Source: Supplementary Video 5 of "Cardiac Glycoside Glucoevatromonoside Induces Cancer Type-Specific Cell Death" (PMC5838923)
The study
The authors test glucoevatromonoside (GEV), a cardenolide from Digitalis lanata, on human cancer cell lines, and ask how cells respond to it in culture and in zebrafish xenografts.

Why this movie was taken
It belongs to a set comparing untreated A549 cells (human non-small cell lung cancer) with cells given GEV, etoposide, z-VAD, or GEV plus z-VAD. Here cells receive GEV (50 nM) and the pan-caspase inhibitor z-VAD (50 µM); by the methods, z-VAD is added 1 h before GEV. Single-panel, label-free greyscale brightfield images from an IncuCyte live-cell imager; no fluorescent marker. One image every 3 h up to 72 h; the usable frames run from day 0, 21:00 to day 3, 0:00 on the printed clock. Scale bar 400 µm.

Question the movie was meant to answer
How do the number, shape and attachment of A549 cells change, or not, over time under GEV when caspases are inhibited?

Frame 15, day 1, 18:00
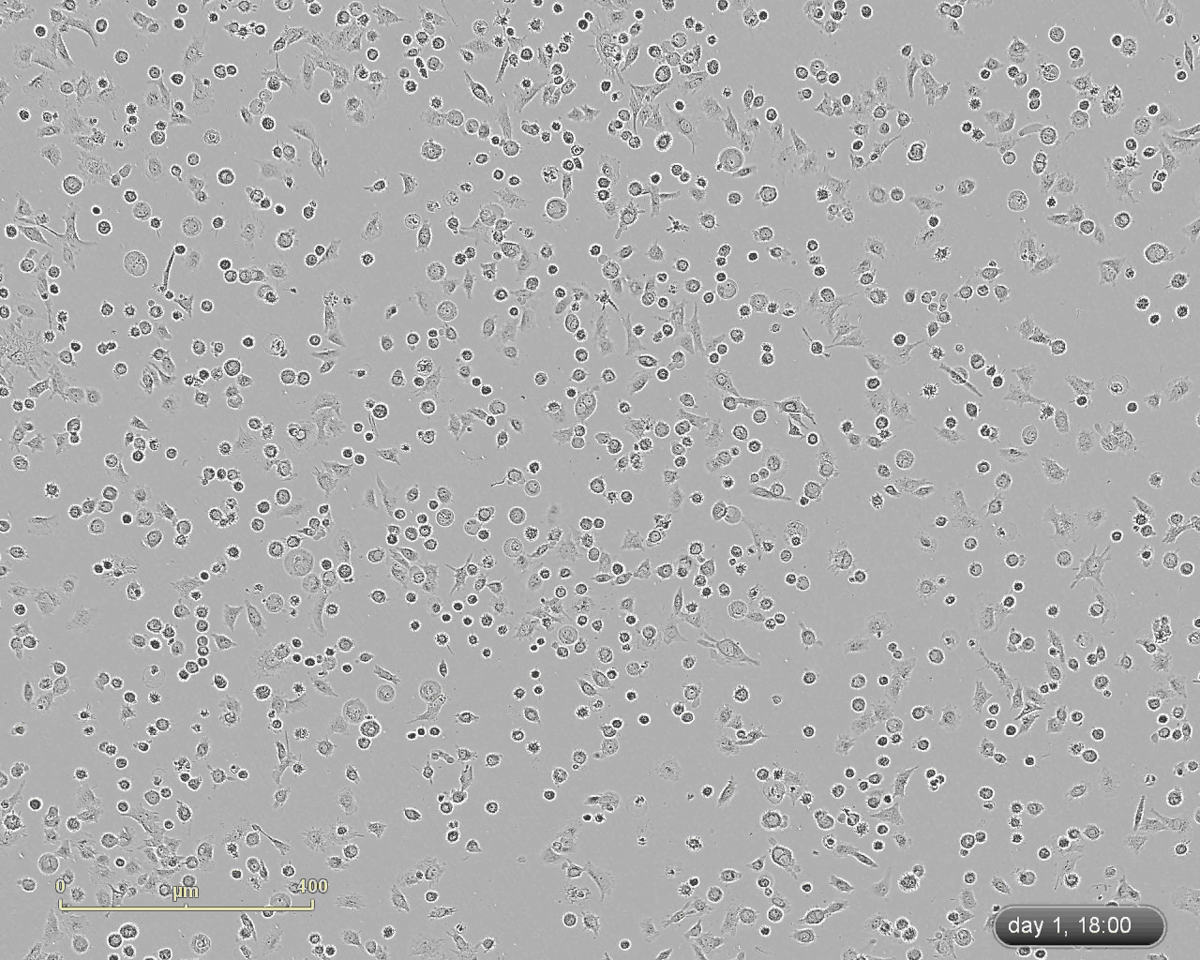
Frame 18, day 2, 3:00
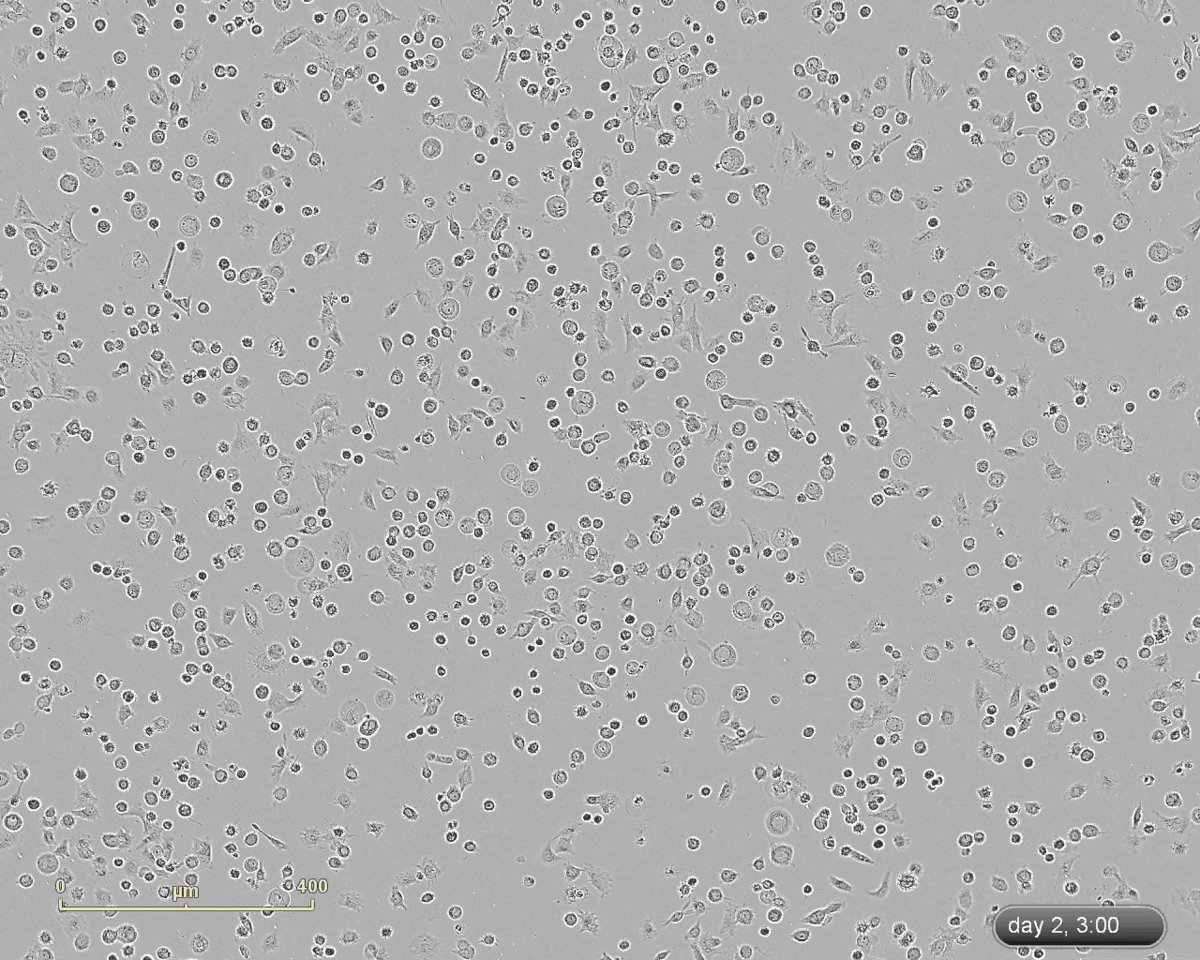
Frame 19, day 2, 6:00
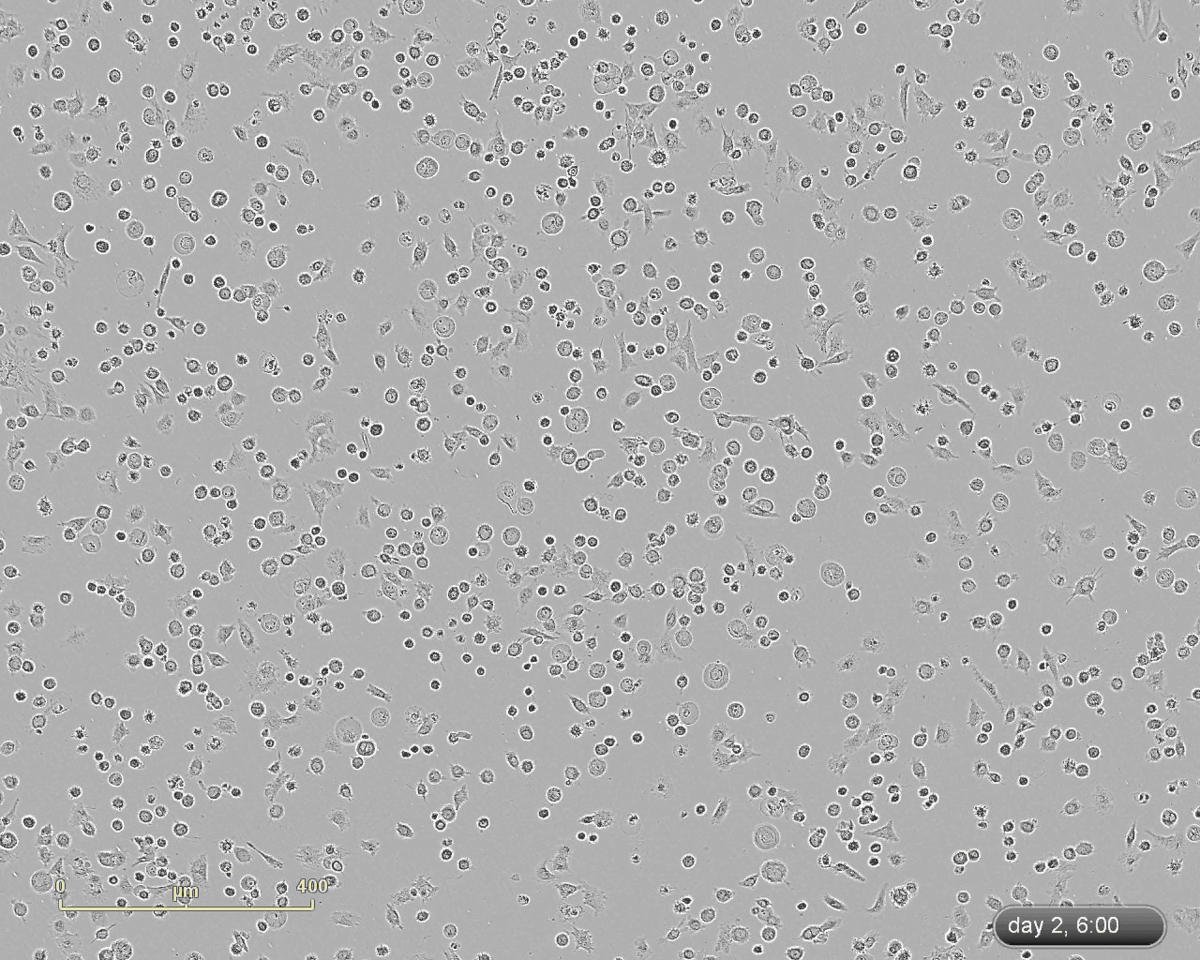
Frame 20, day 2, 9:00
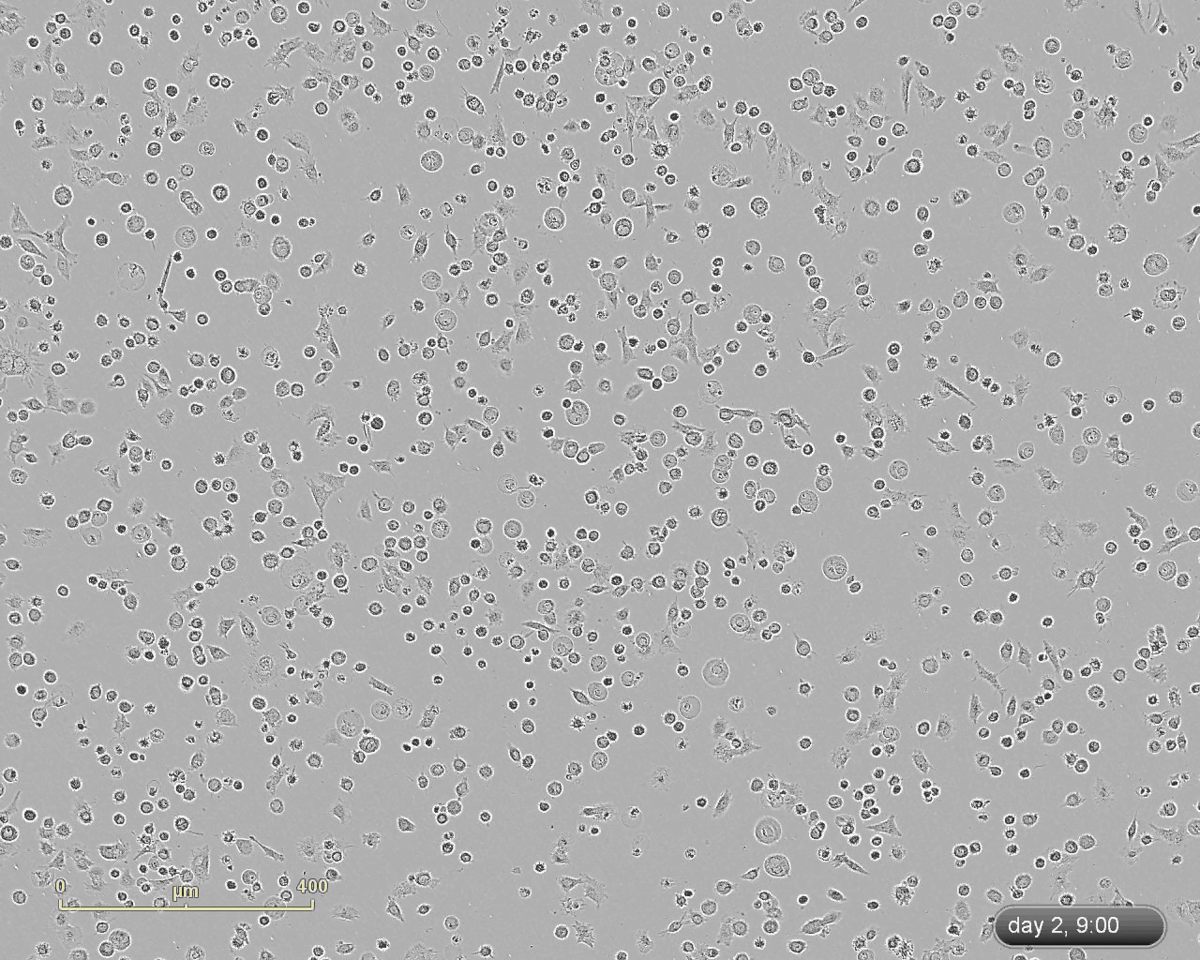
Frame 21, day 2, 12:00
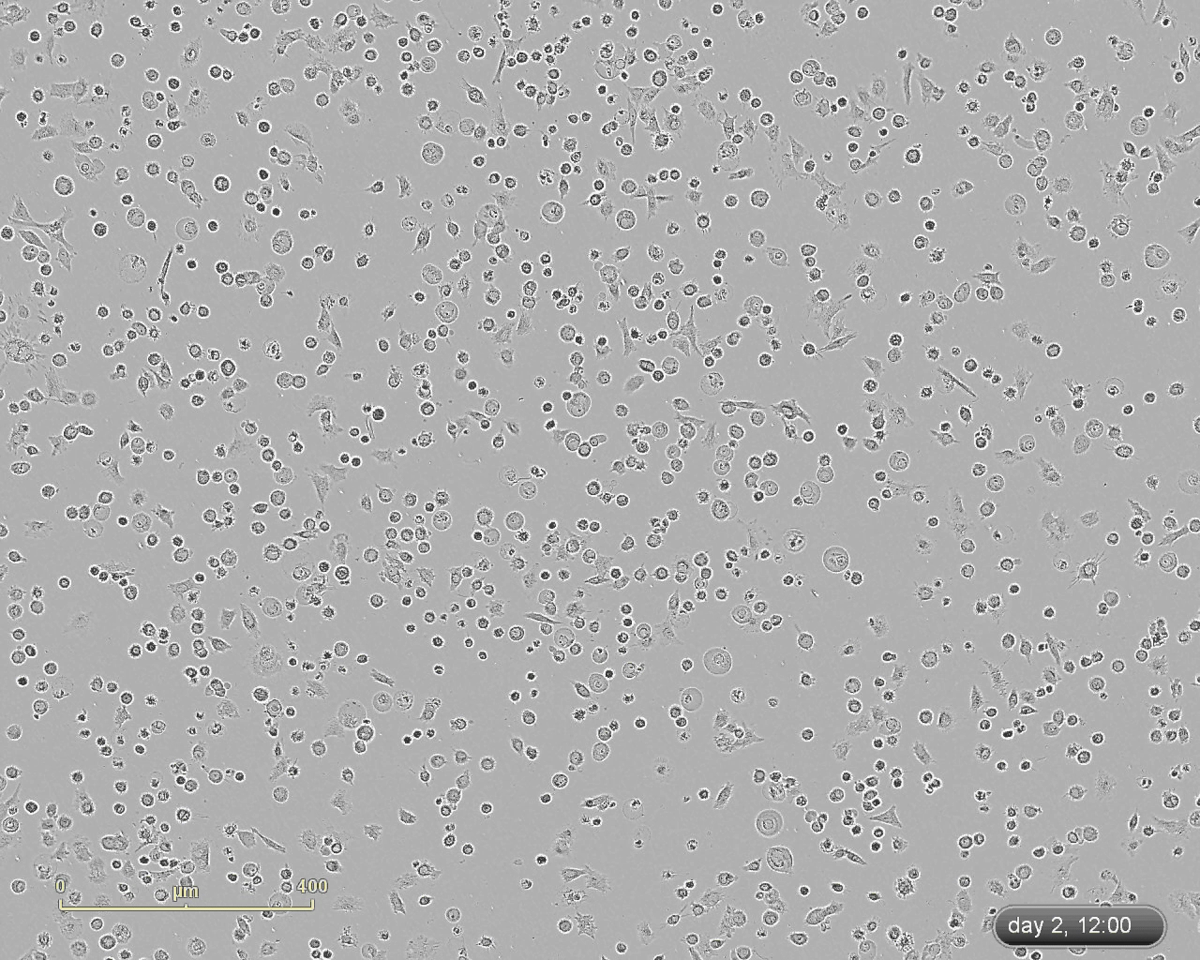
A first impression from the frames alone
Loss of spreading and loss of surface integrity are two separate phases, about a day apart. Seen: most rounding is over by about day 1, 18:00, but surface failure (crisp sphere to faint outline) recurs later and is most frequent from day 2, 15:00 to 21:00, when at least eight cells fade in six hours. Some of these had been round and sharp for more than a day. Inference: detachment does not start a short countdown to lysis. A second slow process, such as ATP decline, cortical decay, gradual ion loading or a late necrotic programme, may set the time of rupture. An endpoint assay at one time would merge the two phases. The timing is an impression from contact sheets, not a full count.

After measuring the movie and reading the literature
Drug-treated cells round early, some break later
Lung cancer cells given a heart-drug-like poison plus a caspase blocker round up mostly within two days, but only about a quarter of early-rounding cells visibly lose their surface by day 3, most of these a day or more after rounding and at very uneven delays.

What cannot be tested comes first: the movie has no dye, ATP or ion sensor, so fading is not proof of rupture and the cause is unknown.

A549 cells given glucoevatromonoside (GEV) and z-VAD retract into bright-haloed spheres. Counts per field rise from 53 at frame 1 to 618 at frame 15, stay at 609-637 to frame 22, then fall to 547 at 72 h. Most rounding is over by day 1, 18:00, as the first reader said.

Visible surface failure comes later. Of 124 automatic candidates I kept 48 clear events, scored by eye. The rate per sharp cell is about 0.2% per 3 h to frame 18, 0.66% in frames 19-21 and 1.27% in frames 22-24. It starts climbing near day 2, 9:00; no final peak can be claimed.

The wait from rounding to failure is broad: median 31.5 h, range 6-54 h, at least 24 h in 33 of 48, unrelated to rounding time (Spearman 0.14). Late rounders are cut short by the end of the movie, but among 32 cells round by frame 10 the median is 36 h and 25 waited a day or more. A short constant delay does not fit. The search favoured long waits, and some quick fades exist.

Two corrections follow. Only about 8 of 32 early-round cells had failed by 72 h, so this is not a second phase every cell enters. Failing cells are larger and paler, and 58% had grown against 24% of survivors. Different fates may explain part of what looks like two phases.

In GEV alone, ghosting is also common, so z-VAD does not create it. There the late rise is only about threefold, with roughly twice as many early failures, and about half of the sampled failures came by frame 16. I therefore limit the sixfold rise to this movie. Two other GEV-type movies show the same rise and fall in counts; two without apparent GEV do not round.

The paper's Fig 3 shows near-control double-positive PI with GEV plus z-VAD while metabolic activity has fallen. It writes of 'rapid evolution after cell death commitment'; its Supplementary Figs 3 and 4 give population curves and 48 h stills, not delays. Swelling oncosis under cardiac glycosides is known. The per-cell delay is a new measured case of a known kind.

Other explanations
1. Fixed short delay: against, 33/48 at least 24 h, range 6-54 h. About 5%.
2. Time in drug rather than age since rounding: for, hazard within about 9 h of rounding rises from 2/1332 to 2/204 with clock time; against, hazard also rises with age in frames 14-18 (0/1014 to 2/267) and 22-24 (0.98% to 1.81%, with a dip to 0.31%). Too few events and fragmented tracks; not separable. About 45% as a component.
3. Two fates (compact vs swelling) rather than two phases: for, size and paleness differ and most compact cells persist; against, some compact cells fail late (events 93, 105). About 50% as a component.
4. Dye-permeable at rounding, fading a late corpse change: for, trypan-blue-positive about 23% (24 h) and 36% (48 h) in GEV alone (Fig 2B); against, PI near control in GEV+z-VAD. No dye in the movie. About 20%.
5. Focus, drift or wash-off artefact: against, sharp neighbours in the same frames and lasting outlines; one vanished cell (event 90) excluded. Under 5%.
6. Necroptosis unmasked by z-VAD: against, ghosts in GEV alone and in the probable GEV+NEC-1 movie; Supplementary Fig 3 shows no rescue by NEC-1. Under 10%.
7. z-VAD itself delays failure: for, about 11 early failures in GEV alone vs 5 with z-VAD in frames 9-13, 14 vs 7 in 14-18; against, one field each, unblinded, different density. Open, about 30%.

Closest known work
Nearest opened: PMC7498651 (keyword passages), review: cardiotonic steroids kill non-rodent cells by oncosis with swelling and detachment; ouabain-treated MDCK cells swell 30-40% 5-10 min before detaching, and LDH release in hypotonic stress needed about 5-fold swelling. Same: swelling, detachment and rupture are separable. Differs: population and minutes scale, no A549/GEV. 
PMC4190379 (opened by passages): ouabain hybrid death in glioblastoma; swelling peaks at 3-6 h then volume falls; membrane breakdown by EM at 24 h; z-VAD partly protects. Differs: early transient swelling, no per-cell delay. 
Not opened, abstracts only: PMC10657445 (NINJ1 permeabilises membranes after metabolic death), PMC6345847 (single-cell event timing in A549 death after nanoparticles), PMC6539428 (ouabain detaches epithelial cells). 
Left as new: the per-cell waiting times and late-rising failure rate under GEV+z-VAD in A549, and that failing cells are the larger, paler ones.

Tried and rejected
The earlier statement that the late sixfold rise holds regardless of caspase inhibition was tested in Video2 and withdrawn: about threefold there. A loose ring detector counted flat-cell nuclei as round cells (909 at frame 1); stricter halo thresholds used after. Track start as rounding time rejected; rescored by eye. Most automatic fade calls were cells that had moved or respread; 48 of 124 kept. Tracks of at least 4 frames exclude quick deaths; quick fades only sampled. At-risk ages are underestimated because tracks fragment, so the clock-versus-age table is indicative. Scoring was by one unblinded reader. Video7 and Video9 were counted, not scored for ghosting. A check gave no counts for the other movies; Video4 and Video8 were then counted at every third frame. Untreated Video1 not opened.

